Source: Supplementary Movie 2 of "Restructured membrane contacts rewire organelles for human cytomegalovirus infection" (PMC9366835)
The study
The authors examine membrane contact sites, where organelles lie close together and exchange material, in human cells infected with human cytomegalovirus (HCMV) and other viruses, using targeted proteomics and microscopy.

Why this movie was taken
To follow contacts between the endoplasmic reticulum (ER) and mitochondria in living cells during infection. The cells are MRC5 human lung fibroblasts transfected with eGFP-Sec61β (ER, cyan) and mito-BFP (mitochondria, red), infected with HCMV and imaged every 24 hours up to 120 hours post-infection (hpi). The file joins separate clips, each 2 min long at 2 s intervals, so it is not one continuous recording. Scale bars 10 µm. After the 120 hpi clip comes a 7×7 µm region from a 120 hpi cell labelled with mCherry-Sec61β (ER, cyan), mito-BFP (mitochondria, red) and eGFP-OMP25 (outer mitochondrial membrane, OMM, yellow). It is shown in side-by-side panels; one appears to show ER in grey with OMM in yellow. The exact panel layout and labelling of the earlier clips are unsure.

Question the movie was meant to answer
How are ER and mitochondria arranged relative to each other, how do they move, and does this differ between time points?

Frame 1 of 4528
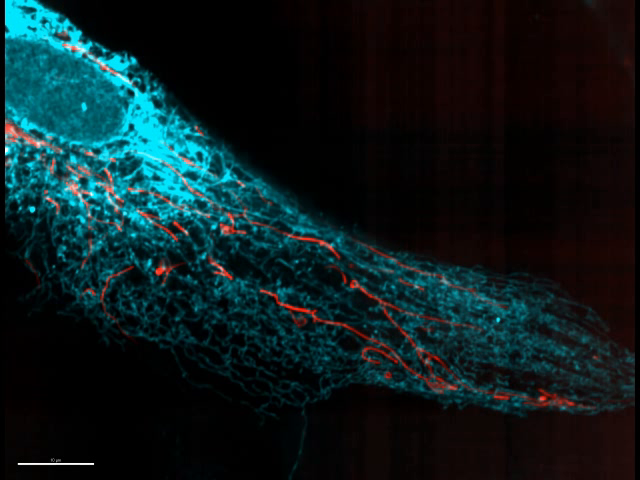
This fibroblast keeps its ER as one continuous membrane system, marked by Sec61β: the nuclear envelope, dense membrane packed around the nucleus, and a fine mesh of tubules joined at junctions that reaches into the tapering end of the cell. Mitochondria, marked by mito-BFP, thread through this mesh. In other cells, ER and mitochondria come within tens of nanometres of each other, held by tether proteins, and exchange calcium and lipids there; ER tubules also wrap mitochondria where they divide. Both organelles are moved and stretched along microtubules. HCMV needs membrane and energy for its long replication cycle, and its protein pUL37x1 (vMIA) is known to fragment mitochondria, so the experiment asks whether these contacts and their motion change as infection proceeds.

Here the mitochondria are mostly long, thin and sometimes branched or looped, running along the cell's long axis, with shorter pieces near the nucleus. This suggests that fusion still offsets fission, and the alignment probably follows microtubules. Such a network fits an uninfected or early-infected cell, though the frame does not state the time point. Mitochondria cross ER at many places, but light microscopy overlap shows proximity, not proven contact, and a single frame cannot show how long any pairing lasts.

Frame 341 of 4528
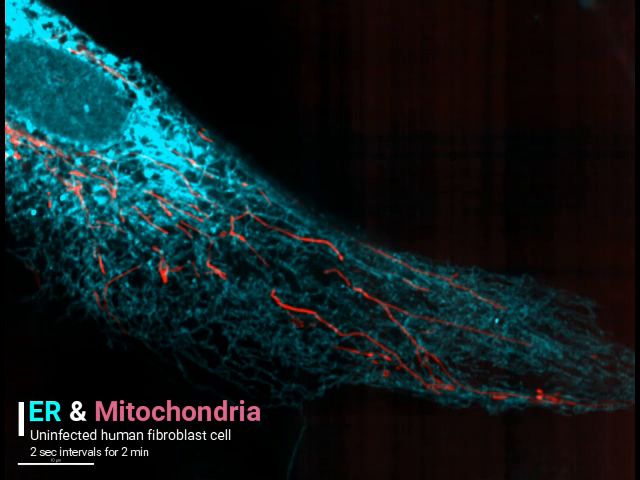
The uninfected fibroblast keeps its ER and mitochondria in constant motion without changing their overall arrangement. The caption settles the earlier uncertainty: this is the baseline before infection. Within this 2-minute clip, ER tubules shift and remodel their mesh throughout the thin cytoplasm, while the dense perinuclear ER stays in place.

Mitochondria bend, slide and reach toward one another individually. A long thread advances its end about 3 µm toward the cell tip, a pace that fits kinesin pulling along microtubules, then draws most of the way back. A short rod extends a thin process up to a compact knot between nucleus and tip, and a second compact mitochondrion sends a fine tubule across to the same rod. The three look linked for part of the clip, possibly by fusion, though crossing would look the same, and the links loosen late as the knot opens into an angled tubule beside the long thread. Hooked mitochondria near the tip unfold into straighter pieces.

Mitochondria stay mostly tubular, with no general fragmentation. They remain within the ER mesh as both move, so many ER–mitochondria pairings are probably brief and re-formed, but tethered contacts cannot be resolved here.

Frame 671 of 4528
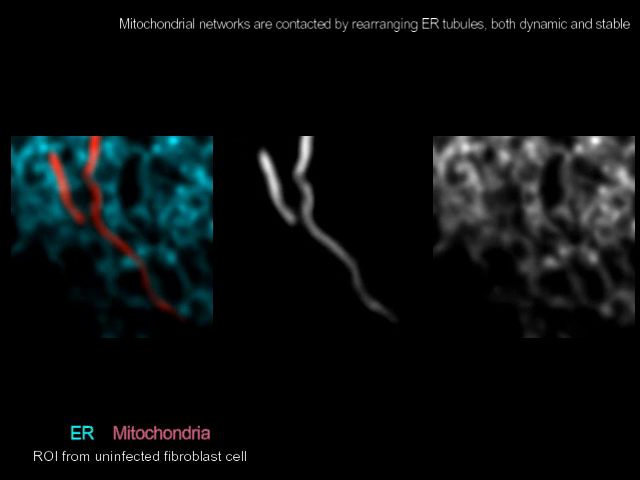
In this uninfected region, the ER keeps rebuilding its mesh around mitochondria that move, bend and stay intact. The short mitochondrion begins as a hook, advances toward its long neighbour, partly recurls, then straightens into a rod beside it. The two come close without visibly joining, so proximity alone does not lead to fusion here. Motor pulling along microtubules probably unfolds the hook.

The long mitochondrion holds its general path but becomes wavier, and its far end draws back from the region's edge. This suggests slackening or compression along its length, perhaps as motors or ER attachments release. Its brief dimming partway along recovers, which fits a focus shift rather than fission.

Sec61β-marked tubules and junctions beside both mitochondria rearrange, while some ER remains near the long one throughout. A mitochondrion could therefore keep ER company while individual tubules are exchanged, as the caption's "dynamic and stable" implies, though tethering itself is unresolved. An elongated ER-poor gap nearby changes width, possibly around an unlabelled organelle.

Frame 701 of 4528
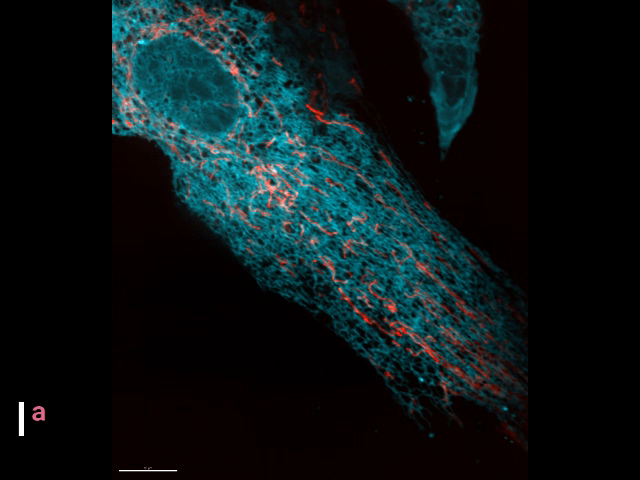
In the last moments of the uninfected region, the short mitochondrion swings its lower end onto its long neighbour, forming a Y. This updates my earlier note that they stayed apart: they now meet, though fusion and simple overlap look alike before the clip ends.

A different fibroblast follows, so differences from the first are not changes in one cell. Its time point is not yet stated, though an early infected stage is likely from the order. Its ER is continuous and finely meshed, packed through the thick cytoplasm and opening into polygonal tubules at the thin margin. Small round gaps in the ER near the nucleus probably hold unlabelled organelles.

Mitochondria are mixed: long threads follow the cell axis away from the nucleus, while short, curled and ring-like forms are scattered between, with a tangle just beyond the nucleus. That hints at more fission or less stretching along microtubules, but wholesale fragmentation has not occurred. Little moves yet, so contact dynamics remain untested.

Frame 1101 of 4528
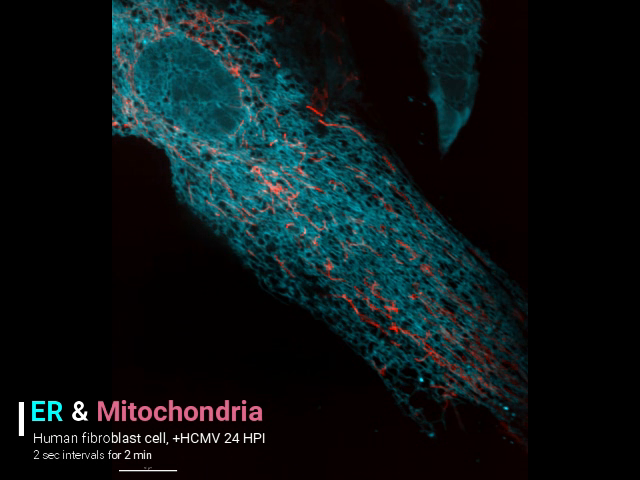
At 24 hours post-infection, this fibroblast still has a mobile mitochondrial network within a continuous ER, confirming the early stage I guessed. In other work, vMIA is an immediate-early protein [PMC4999870], so it could already be present, and viral DNA replication is starting around now, but no viral marker here shows how far this cell has progressed.

Over the clip, the tangle beside the nucleus rearranges into a tighter cluster with radiating arms. Several curled mitochondria farther out change shape or give way to short pieces, while a hooked one persists. Long threads still run along the cell axis, and a rod and curved thread near the upper flank barely move, so mobility varies locally. Microtubule anchoring or ER tethering could hold them, but neither is visible. Overall dimming is probably bleaching, so fainter threads need not mean fission.

Along the opposite flank, the ER mesh loosens into wider polygons while the cell edge stays put. Tubule remodelling probably contributes, although a slight focus change could also reveal them.

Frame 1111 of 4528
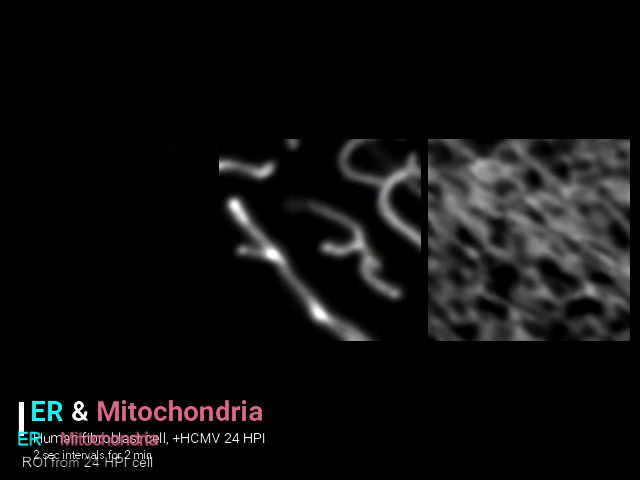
The 24-hour infected fibroblast keeps tubular, branched mitochondria inside a dense ER mesh. The movie has cut to a small region of a 24 hpi cell, so nothing here is a change from the previous view. By shape, one panel holds the mitochondria and the other the ER.

One long mitochondrion carries a short side arm, a second forks, and others curve or form open loops, so fusion probably still balances fission and vMIA, if present, has not broken up the network here. Crossing tubules could mimic some branches. The brighter swelling at the side-arm junction may be thicker matrix or overlap.

The ER is tightly packed, with tubules running roughly parallel to the long mitochondrion, perhaps because both follow the same microtubules, and it opens into rounded gaps elsewhere. If the panels are aligned, a large gap lies beside rather than over the mitochondria, so it probably holds another organelle. Contact and motion cannot yet be judged.

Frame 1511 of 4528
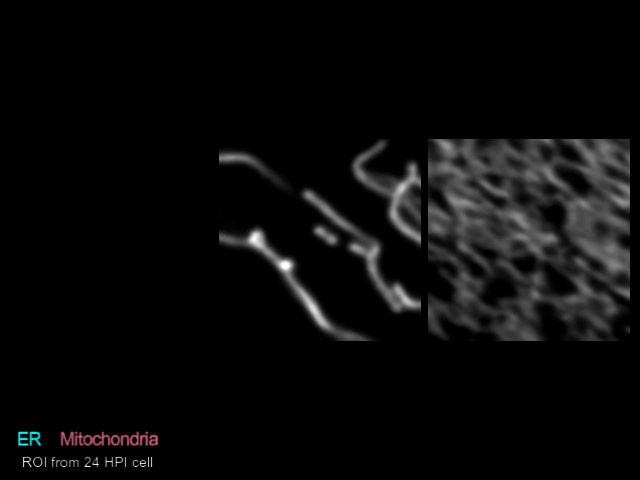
The 24-hour infected fibroblast divides and reshapes its mitochondria locally while the network stays mostly tubular. The forked mitochondrion straightens, then its whole side arm comes off as a short fragment, leaving a smooth parent with no stub, so fission is likely, though a thin, dim bridge could be missed. The parent later kinks and forms a new side arm in nearly the same place, and the fragment persists beside it. The caption links ER tubules to long-lived constrictions that often lead to fission. Elsewhere, ER wrapping helps set such sites before the dynamin-like protein Drp1 completes the cut. Here, ER tubules lie close by and keep rearranging, but wrapping cannot be resolved.

Short-lived reaching is common. Just before the arm detaches, a neighbour extends and joins or overlaps the fork's upper arm, then pulls away, so no lasting fusion follows. The long mitochondrion draws in its first side arm, sends a faint one toward the new fragment and withdraws it, then gains one that reaches the region's edge as its free end swings and retracts into a bright knob. A last arm late in the clip collapses into a bead. Pulling by motors probably draws out these arms. The exchange looks like ordinary remodelling; vMIA's role cannot be judged.

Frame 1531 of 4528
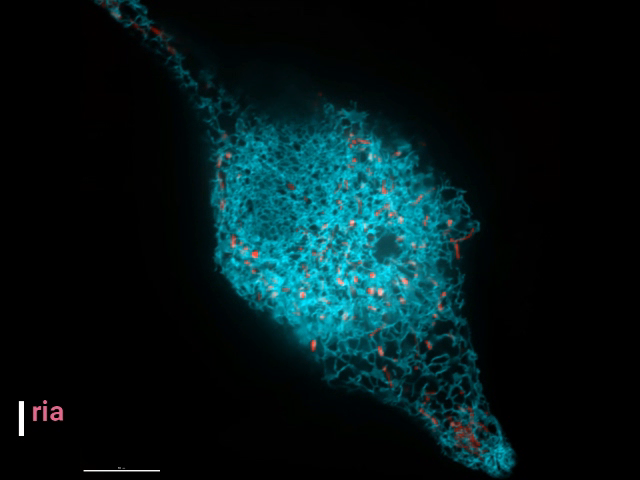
This fibroblast has a largely fragmented mitochondrial population within an ER that remains one continuous mesh. The movie has cut to a different cell, probably at 48 hpi given the order, though the time point is not yet stated. Instead of long threads, it holds mostly rods and dots about 1 µm long, few of them over 2 µm, scattered through the cell body, with a few short tubules near the margin and a denser group in one tapering end. Fission probably now outpaces fusion, as expected if vMIA has accumulated, but cell-to-cell variation, stress or mitochondria crossing the focal plane could contribute.

The ER is tightly meshed in the thick cell body and opens into wide polygons toward the tapering end. A finely meshed zone with few mitochondria may be ER overlying the nucleus. A rounded gap about 4 µm across excludes ER and probably holds an unlabelled compartment, whose identity is unclear. Fragments sit among ER tubules and have barely moved so far, so contact stability is untested.

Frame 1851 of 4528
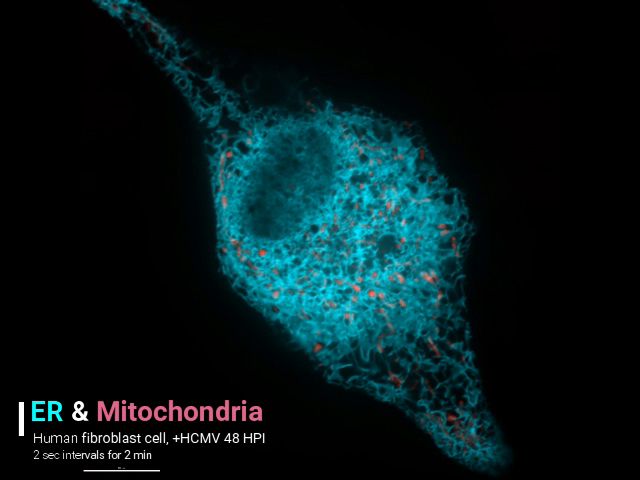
At 48 hours post-infection, this fibroblast keeps its mitochondria as short, separate pieces while its ER goes on remodelling around them, and the caption confirms the stage I guessed. No network re-forms over the clip. A round mitochondrion just below the nucleus and a rod at the flank hardly move, whereas many pieces in the thick cell body change place or orientation. The stationary ones could be held by ER tethers, but loss of motor attachment would look the same. Along the flank beside the nucleus, separate pieces come to look like a thread, by alignment, fusion or focus.

The ER-poor oval that emerges is the nucleus, coming into the focal plane as focus drifts, so the fine mesh seen first was ER lying directly above or below it; one mitochondrion sharing that layer fades as the nucleus sharpens. The drift also limits what the denser mesh and dimmer mitochondria in the tapering end can mean. The smaller ER-free gap stays put, so it is a stable compartment, perhaps a vacuole or part of a forming viral assembly site.

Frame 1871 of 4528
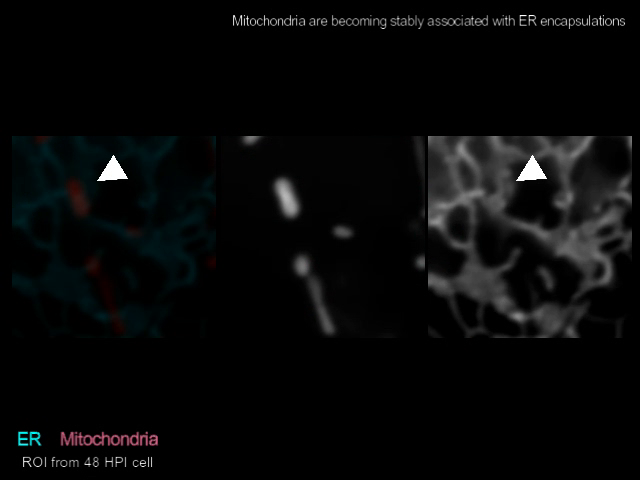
In this small region of a 48 hpi cell, the mitochondria are short and mostly separate among ER tubules and flatter, sheet-like patches, in keeping with the fragmentation seen across the whole cell. The movie has cut to a new view that shows no movement yet, so the caption's "stably associated" is still the authors' claim.

A thick rod, a round bead and a thin tail lie roughly end to end, probably pieces of one longer mitochondrion split by fission, though separate ones on a shared microtubule would look alike. The bead and tail may still be joined by a thin neck. Mito-BFP is dimmer in the tail, as expected of a narrower matrix.

ER lies along the rod, a short curved ER tubule ends beside the bead, and a small oval mitochondrion sits against an ER patch. Encapsulation would mean ER curving around a mitochondrion, perhaps held by tethers such as VAPB–PTPIP51, but no complete wrap is resolved here.

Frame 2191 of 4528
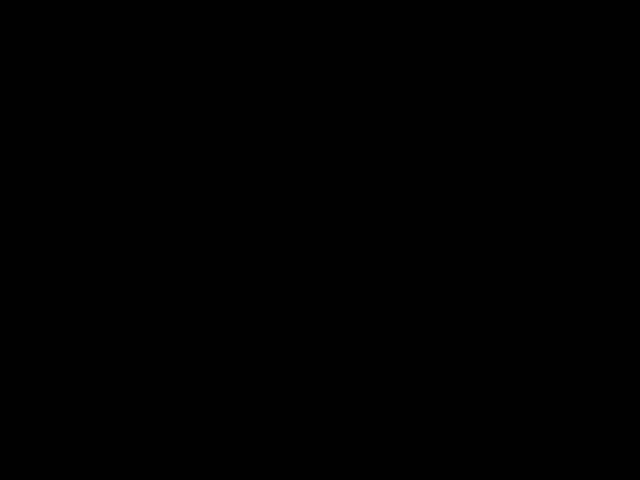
In this 48 hpi region, one mitochondrion keeps its place beside ER while others move freely, so stable association applies to some mitochondria and not all. The thick rod stays within about half a micrometre and tilts only slightly for most of the clip, with ER bordering it even as nearby tubules and gaps change shape. Tethering could hold it, perhaps through VAPB–PTPIP51, but loss of motor attachment would look the same, and no full ER wrap is resolved. In the last third, a thin, curved mitochondrion reaches the rod's upper end; the rod briefly shortens and swings, then recovers, and the two remain end to end. They look continuous at moments and narrowed or separate at others, so fusion is possible but unproven.

The bead and tail prove to be separate: a gap opens between them early on, and each then moves independently. The tail swings and gathers with other thin pieces into an angled cluster, where ER tubules converge late in the clip, and the bead, briefly fainter, rounds up and drifts toward them. Shared microtubules or ER attachment could collect these pieces; touching does not show fusion. The clip has now ended, and the blank frame carries no biology.

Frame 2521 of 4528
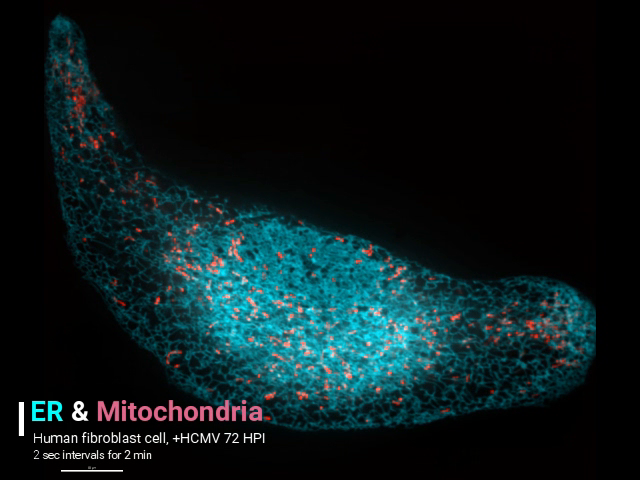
This 72 hpi fibroblast keeps its mitochondria fragmented and its ER continuous, so the fragmented state seen at 48 hpi also appears later, though in a different cell. Most mitochondria are dots or short rods, dense in the thick cell body and gathered at both ends; only a few short threads appear. Fission probably still outpaces fusion, in line with vMIA, which is not labelled here.

Over the clip, fragments jostle and reorient locally without rebuilding a network, suggesting short motor-driven moves. Two in the finely meshed, mitochondria-poor zone, probably ER over the nucleus, nearly hold their places while the surrounding ER is reshaped. ER tethering could hold them, but so could lack of motor attachment. At the blunt end, a dense ER patch opens into tubular mesh, by remodelling or a slight focus shift.

By this stage HCMV usually has a juxtanuclear assembly compartment; no large ER-free zone marks one here, though it could lie above this plane.

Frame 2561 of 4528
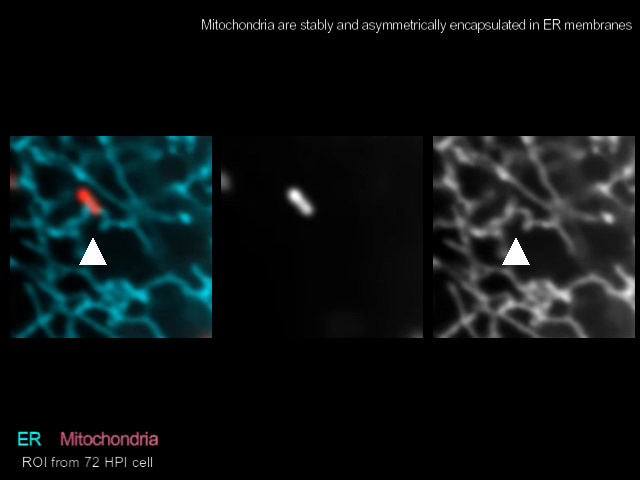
In this 72 hpi region, the ER bends around one end of a short mitochondrion and leaves much of the rest without a clear border, an arrangement that fits the "asymmetric" part of the caption. The movie has cut to a new small region, and nothing has moved yet, so "stably" remains the authors' claim.

The mitochondrion is an isolated rod with few neighbours, as expected of a fragmented population. A kinked ER tubule, continuous with the surrounding network, curls against its lower end, where Sec61β and mito-BFP overlap. ER held by tethers such as VAPB–PTPIP51 could follow the outer membrane this way, enlarging the area for lipid and calcium exchange, but a tubule simply passing above or below would look similar. Elsewhere the ER forms open polygons with a compact knot of loops that has no bright mitochondrion inside, so ER curvature alone does not mark encapsulation. The test is whether the curl keeps its grip if the rod moves.

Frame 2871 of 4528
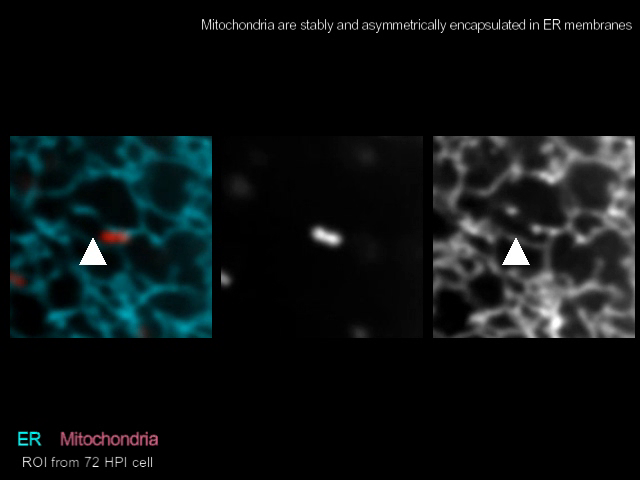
The ER keeps meeting this short mitochondrion while rebuilding almost everything around it, so the association outlasts the individual tubules nearby. The rod, about 1 µm long, stays intact, turns from oblique to nearly horizontal and shifts about 1.5 µm over the clip. A tubule meets its lower end at first, still trails from that end midway, and meets it again late. The rod probably turns with its ER attachment, as tethers such as VAPB–PTPIP51 would allow.

The grip is partial and changes. Sec61β overlap moves between the two ends and at times leaves that lower end, and an ER spot at the upper end is left behind late in the clip as the rod moves away. This supports asymmetric contact, but no continuous ER wrap is resolved.

By contrast, a thin, long mitochondrion appears below, tilts and crosses about 6 µm to the region's edge within about 50 seconds, probably pulled by motors. Mobility therefore still differs between mitochondria at 72 hpi. The ER's late thickening into a denser mesh could be remodelling or a focus shift.

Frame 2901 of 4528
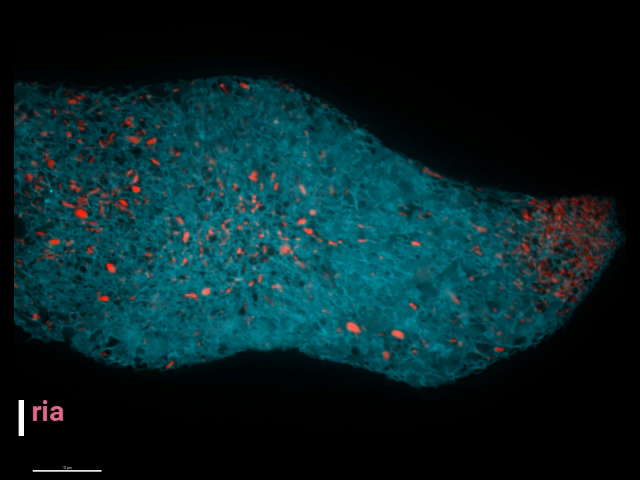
This fibroblast carries a fully fragmented mitochondrial population in a dense, continuous ER, and its fragments now differ strikingly in size. The movie has cut to another cell, probably at 96 hpi given the order, though the stage is not yet stated. Most mitochondria are small dots or short rods, but scattered ovals about 2 µm long are much wider. They may be swollen, with an expanded matrix, or several fragments packed together; higher mito-BFP expression or blur could exaggerate them.

Roughly a hundred or more small pieces crowd into one blunt end, while the neighbouring cytoplasm holds few. Plus-end motors probably deliver fragments there, or they become trapped where the cell narrows. The mitochondria-poor, hazier ER zone may overlie the nucleus, as in earlier cells. In other work, fragmented mitochondria are typical of HCMV infection while oxidative phosphorylation proteins and membrane potential are often raised, although reports conflict [PMC8015347], so small mitochondria need not mean failing ones. Nothing has visibly moved yet, so contact stability is untested.

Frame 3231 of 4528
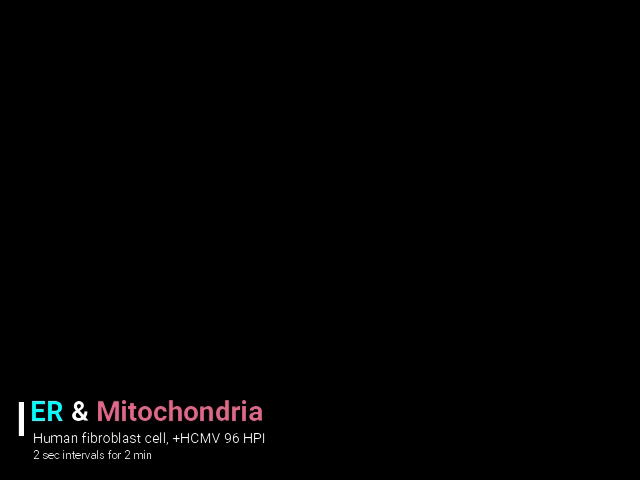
At 96 hours post-infection, as the caption now confirms, this fibroblast keeps its mitochondria in separate pieces that differ in mobility, and no network re-forms over the clip. Two large ovals, one near the lower flank and one in the thick cell body, hardly move, while a second flank oval pivots almost in place. Their persistence for two minutes makes a chance overlap of passing fragments less likely, although swollen mitochondria and stable clusters still look alike. Greater drag, lost motor attachment or ER tethers such as VAPB–PTPIP51 could hold them.

Small fragments in the central cytoplasm reshuffle faster: a loose chain breaks up, and larger pieces gather beside a nearly stationary round mitochondrion without clear fusion. The crowded blunt end keeps its population together, suggesting retention there, while its dimming may be bleaching or focus drift.

The ER stays continuous around both mobile and stationary mitochondria, but individual contacts are unresolved at this scale. The cell view has now ended.

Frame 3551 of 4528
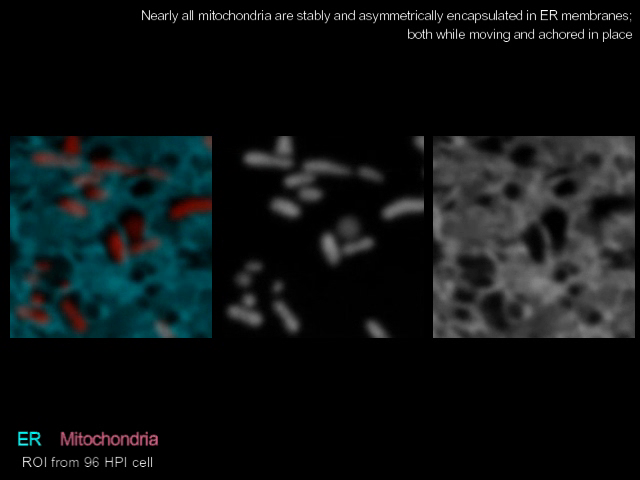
At 96 hpi, the ER encloses many mitochondria in pockets within a dense, partly sheet-like matrix, some pockets persisting while mitochondria elsewhere move. In this new region, a thick rod and a dim, round mitochondrion hold their places throughout, and an ER strand still runs between them late in the clip. Both fill their ER pockets unevenly, with ER close on one side and a gap on another. This supports asymmetric encapsulation better than earlier regions, perhaps through VAPB–PTPIP51 tethers, though a slight channel offset could exaggerate it, and wide mitochondria could simply displace ER from the plane.

Parking can end abruptly. A bright oval sits in its pocket for nearly half the clip, then runs about 3 µm in 6 seconds, a motor-like speed, to join fragments that gather into a bright cluster and later disperse without lasting fusion. Early on, a thin mitochondrion sweeps past below the parked pair just as fast, overlapping ER rather than sitting in a clear gap. A curved mitochondrion separates from a thin neighbour and moves away more slowly, still within an ER gap, so enclosure need not prevent transport. Their initial contact could have been a narrow bridge or overlap, so fission is unproven. Several ER gaps contain no visible mitochondrion and probably hold other organelles.

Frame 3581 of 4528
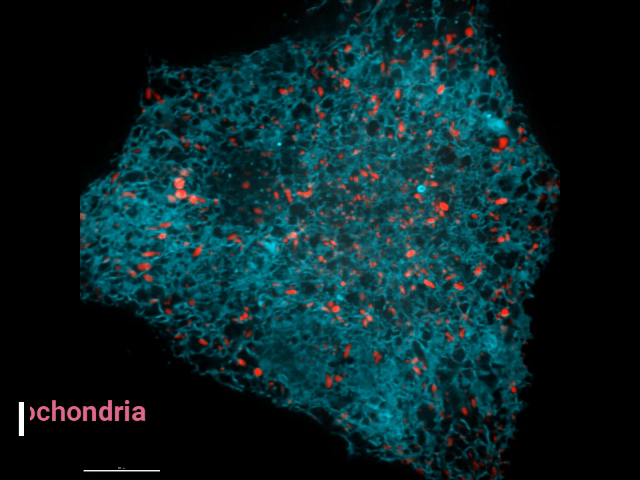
The 96 hpi region ends with the rod and the dim, round mitochondrion still in their ER pockets and the ER strand still between them, while smaller gaps nearby reshape.

A different fibroblast follows, probably at 120 hpi from the order. Its mitochondria are entirely fragmented, mostly dots, with ovals 1–2 µm long among them. They are spread through the broad cell rather than packed into one end, so the crowding at 96 hpi probably reflected that cell's shape or transport. Fission probably still dominates, and the rounder ovals may be swollen.

The ER remains a continuous tubular mesh, with denser patches and wide polygons at the margin, so late infection has not broken it up. A hazy, ER-poor zone about 10 µm across could be part of the nucleus or the viral assembly compartment; three round mitochondria cluster beside it. A bright Sec61β ring about 1 µm wide holds no visible mitochondrion, perhaps an ER whorl or membrane around another organelle. Nothing has visibly moved yet, so contact stability is untested here.

